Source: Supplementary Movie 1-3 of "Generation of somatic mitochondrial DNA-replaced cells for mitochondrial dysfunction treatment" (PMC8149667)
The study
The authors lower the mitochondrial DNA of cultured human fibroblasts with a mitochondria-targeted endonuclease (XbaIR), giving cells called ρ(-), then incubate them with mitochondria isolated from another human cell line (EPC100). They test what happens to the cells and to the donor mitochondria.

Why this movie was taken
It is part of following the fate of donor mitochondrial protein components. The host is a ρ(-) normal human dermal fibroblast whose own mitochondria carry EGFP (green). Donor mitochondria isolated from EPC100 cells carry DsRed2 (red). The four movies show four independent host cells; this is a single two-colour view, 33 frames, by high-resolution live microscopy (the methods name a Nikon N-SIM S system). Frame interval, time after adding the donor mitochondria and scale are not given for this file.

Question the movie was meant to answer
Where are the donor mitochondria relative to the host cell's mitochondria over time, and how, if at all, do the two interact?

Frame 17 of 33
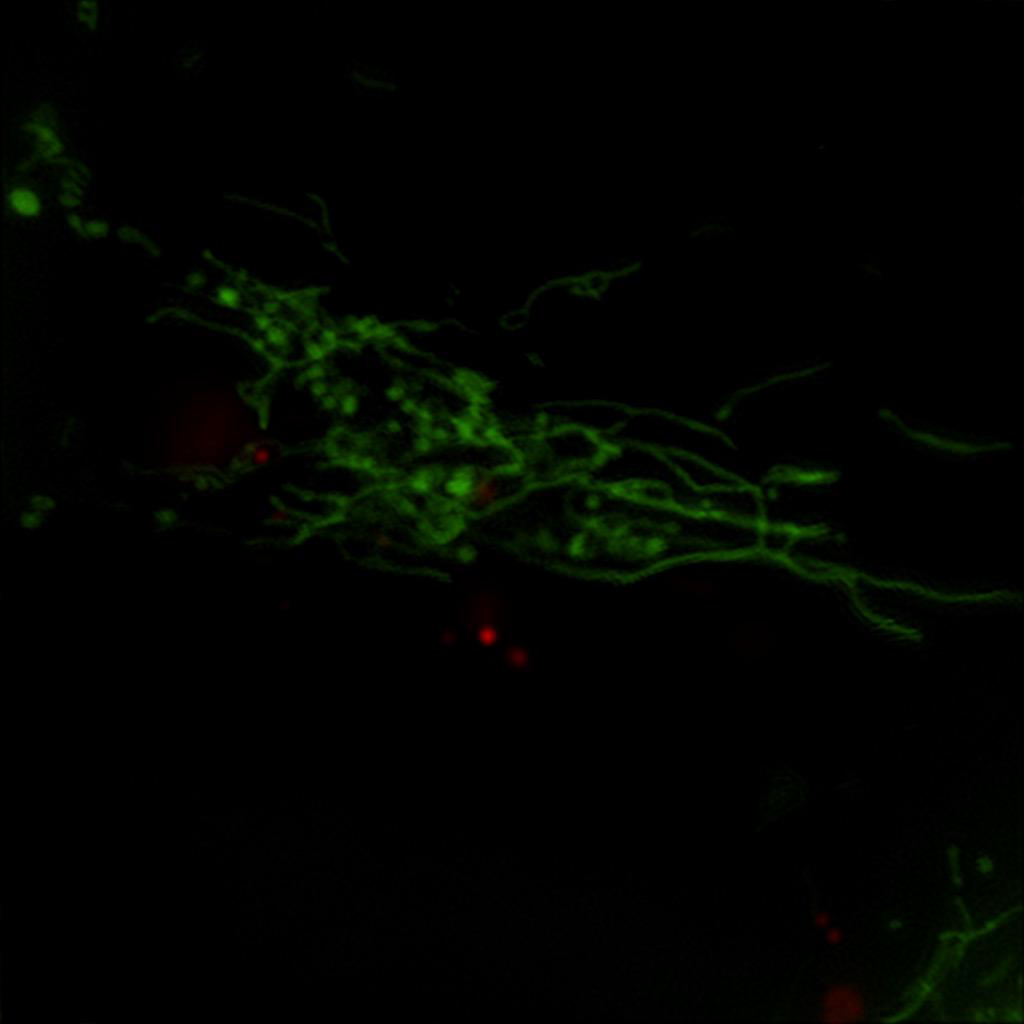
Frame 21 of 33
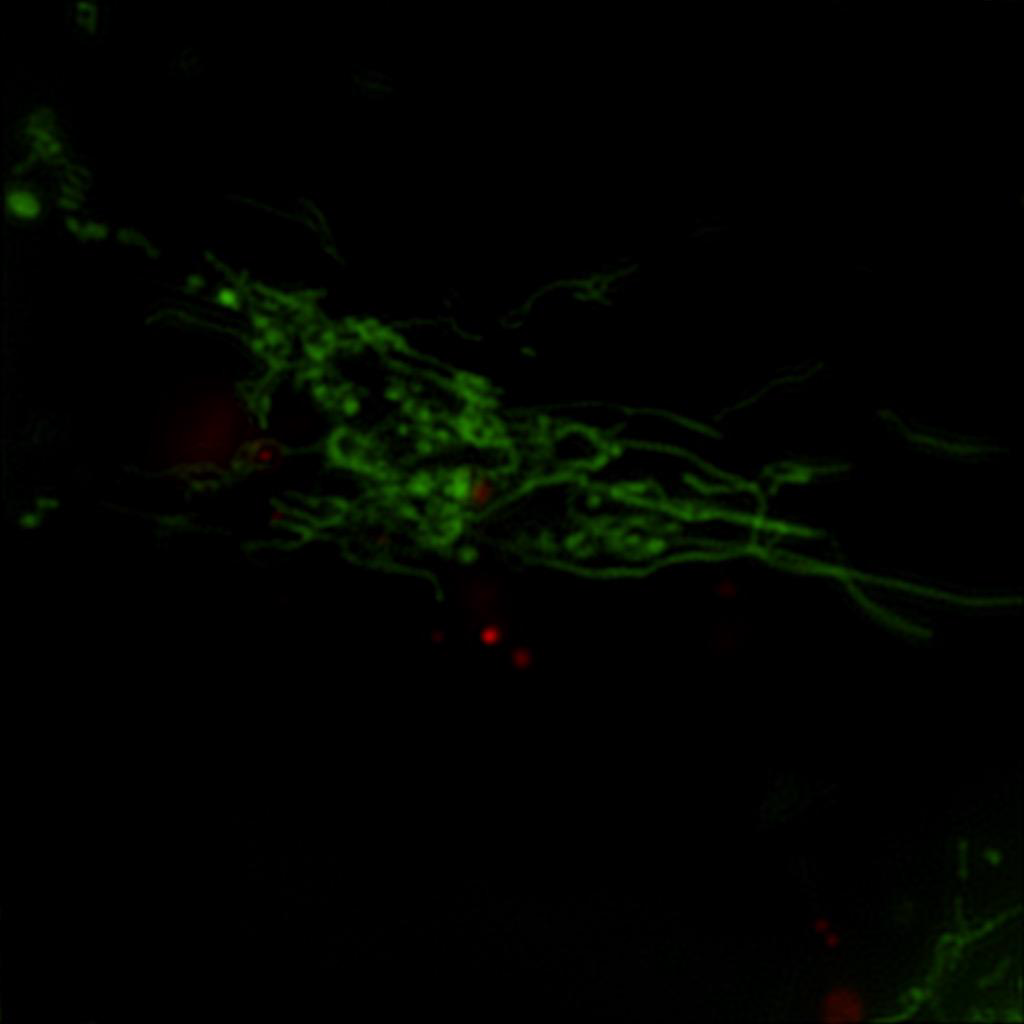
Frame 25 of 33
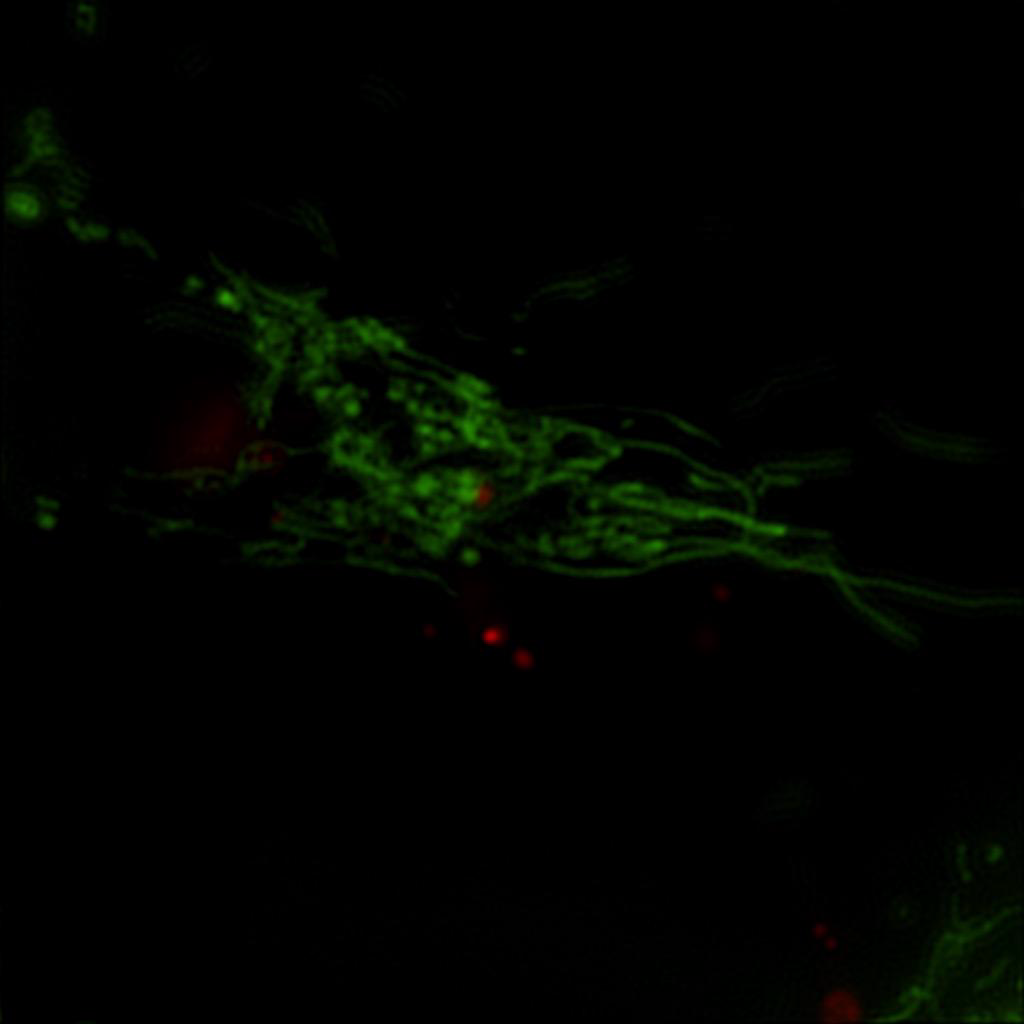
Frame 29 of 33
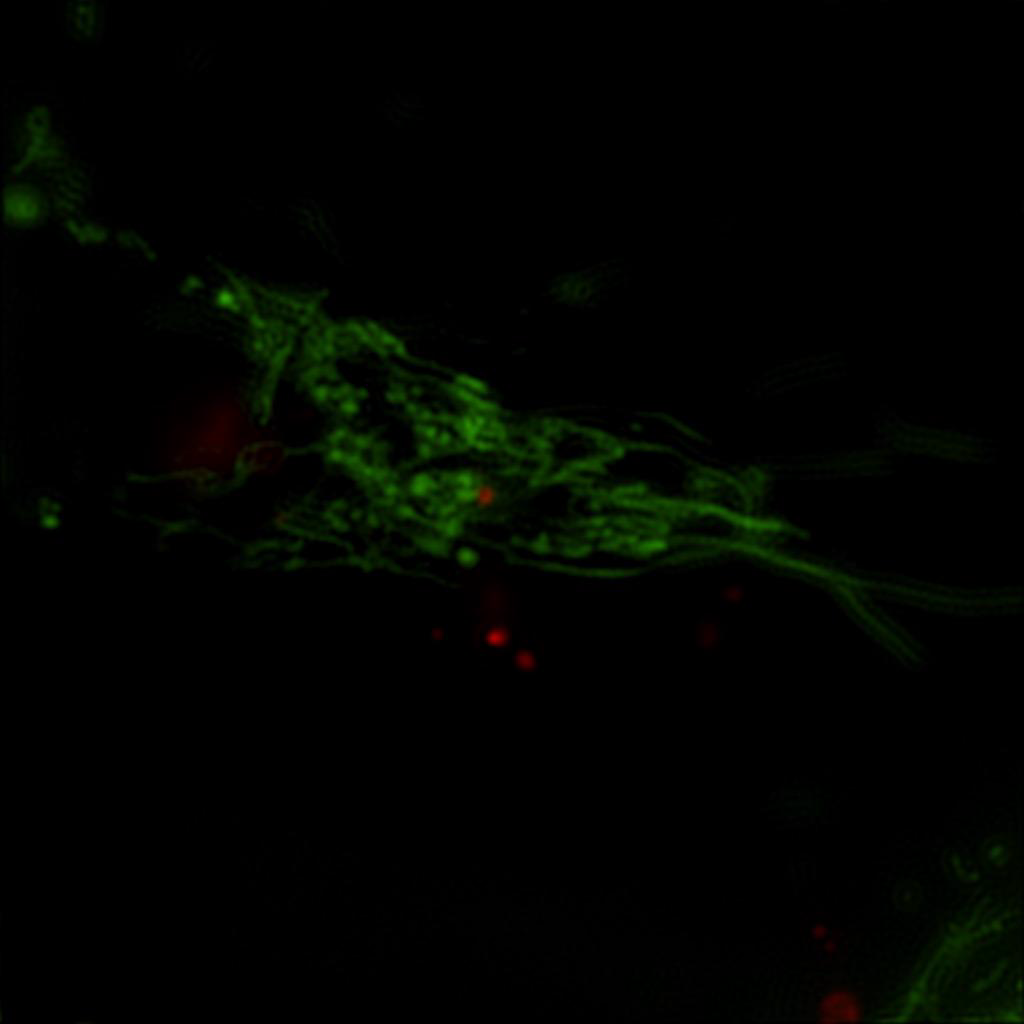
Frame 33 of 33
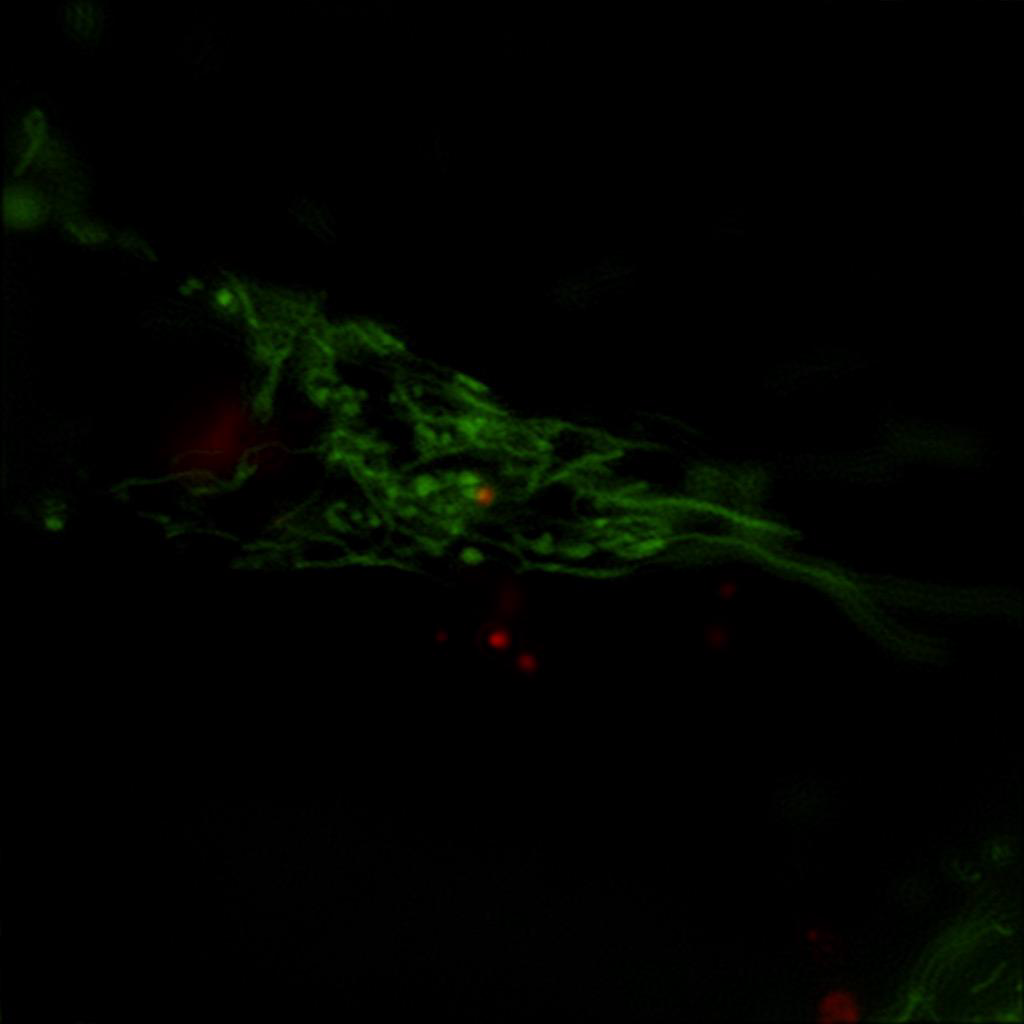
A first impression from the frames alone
A donor stays docked against a rounded host mitochondrion and ends with the two signals overlapping. Seen: DsRed2 is hazy at this site from frame 1, is a discrete donor by about frame 21, and keeps its place beside the same rounded EGFP body while nearby tubules change. In frames 31-33 the two signals overlap over a large part of the donor, which stays compact. Inference: a stationary partner for the whole recording fits a tether, a shared compartment or an early fusion contact better than a random passing. The focus also changes, so a host mitochondrion above or below could give the same overlap. No DsRed2 is seen spreading into the EGFP body.

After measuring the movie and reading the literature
Donor mitochondrion beside a host one as focus shifts
A red donor mitochondrion stays close to a green host mitochondrion for the last 13 frames and is largely overlapped only in the final one, but the focus is changing throughout, so one movie cannot tell real attachment from lying at a different depth.

The tests that would decide this, distance in depth, a membrane marker and matrix exchange, cannot be run on this file. What follows is one donor in one movie.

At the right edge of the perinuclear mass a red donor lies beside bright green host material, within 12 px of it in 13 of 13 bright frames. It is hazy at first and compact later, its area falling from 733 to 159 px while its peak rises about six-fold: it comes into focus. The host body peaks at frames 18-21 and the donor at 31, and focus varies with place in 4 of 4 sister movies, judged by eye. Host tubules also truly move in frames 1-19, so depth and time are mixed.

Large overlap is present in 1 of the 3 reported frames: 0.08, 0.17 and 0.60 of the donor in frames 31, 32 and 33. Cover of 0.60 occurs in 13 percent of random placements. Against my reading, a rise from none to 0.60 in five frames occurs in only 0.8 percent of 479 like sites. These sites overlap and ours was picked for its overlap, but a real change of the host lobe is likely. Movement and focus cannot be told apart. The green is genuine, not bleed. The partner resolves into two lobes.

Stillness does not argue for a tether: two unattached donors in this movie, outside the cell, move less, rms step 1.00 against 2.45 px. Donor and host edge drift together (r=0.83), but after detrending the link is no stronger than shifted series. About half of nearby pixels are as close to green. Weak red in the lower lobe exceeds that of other host bodies at some frames but does not grow; donor blur may explain it. Published fusion shows rapid label spread.

Donors close to host mitochondria occur in 3 of 3 other N-SIM movies, and the paper itself reports contacts without broad fusion in this set (Fig. 4b). Its claim of brief contact cannot be tested, with no interval given. The nearest independent work puts such donors in endosomes and lysosomes before fusion.

Best reading, about 70 percent: a donor comes into focus near host mitochondria in a crowded region, and a lobe overlaps it in projection at the end. Tether or persistent contact, about 15 percent; early fusion, about 4. Nothing new is shown beyond the paper's own statement.

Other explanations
1) Tether or persistent mitochondrial contact, the host lobe moving onto the donor (about 15%). For: 13 of 13 frames close, raw r=0.83, unusual late rise in cover, similar docked donors in 3 of 3 other movies. Against: detrended link not above shifts; different peak focus; the donor is less still than unattached ones. 
2) Early fusion contact (about 4%). For: overlap and weak excess red in the lower lobe. Against: excess does not grow with time, donor stays compact, overlap in one frame, published fusion shows rapid label spread. 
3) Bleed or compression as main cause of the overlap (about 5%). Against: checks. For: coarse chroma, block edge. 
4) Remainder (about 6%): other, for example a donor on the cell surface above the mass. 
Separate question, compatible with all but fusion: the donor may sit inside an endosome or lysosome; plausible from established uptake routes, untested here.

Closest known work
PMC8149667 (source, opened): same cells and movies; contact without broad fusion. Left over: this donor's measured closeness in 13 of 13 frames and the one-frame overlap, neither of which shows a new behaviour. PMC5727261 (opened, passages; nearest independent paper): isolated mitochondria in human cardiac fibroblasts and cardiomyocytes by 3-D SIM and TEM, passing endosomes and lysosomes, most then fusing; same type of donor, but with compartment markers and with fusion reported. PMC8942278 (opened, passages): injected mitochondria fuse with rapid label spread, seen 23 min after transfer in one series, or are degraded without overlap; differs in delivery. PMC3359327 and PMC3981180 (search listing only, not opened): kiss-and-run, and signals between contiguous mitochondria without matrix exchange, among a cell's own mitochondria.

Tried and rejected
Co-movement as proof of a tether: not above circular shifts after detrending. An unattached donor also follows the trend, r=0.85. Frame-33 overlap as above chance in itself: no, 13% of random placements; but the rise since frame 28 is rare, 0.8% of 479 non-independent placements, so I no longer call the late overlap ordinary chance. My first statement that unattached donors are "just as still" was too loose: with matched frames the same-movie ones are stiller. Local flow of neighbouring patches: no consistent link, one patch anticorrelated. Bleed: rejected. Purely static z-stack: not accepted. Matrix transfer: weak, non-growing red in the lower lobe, blur not excluded. Saturation: none in four frames checked.

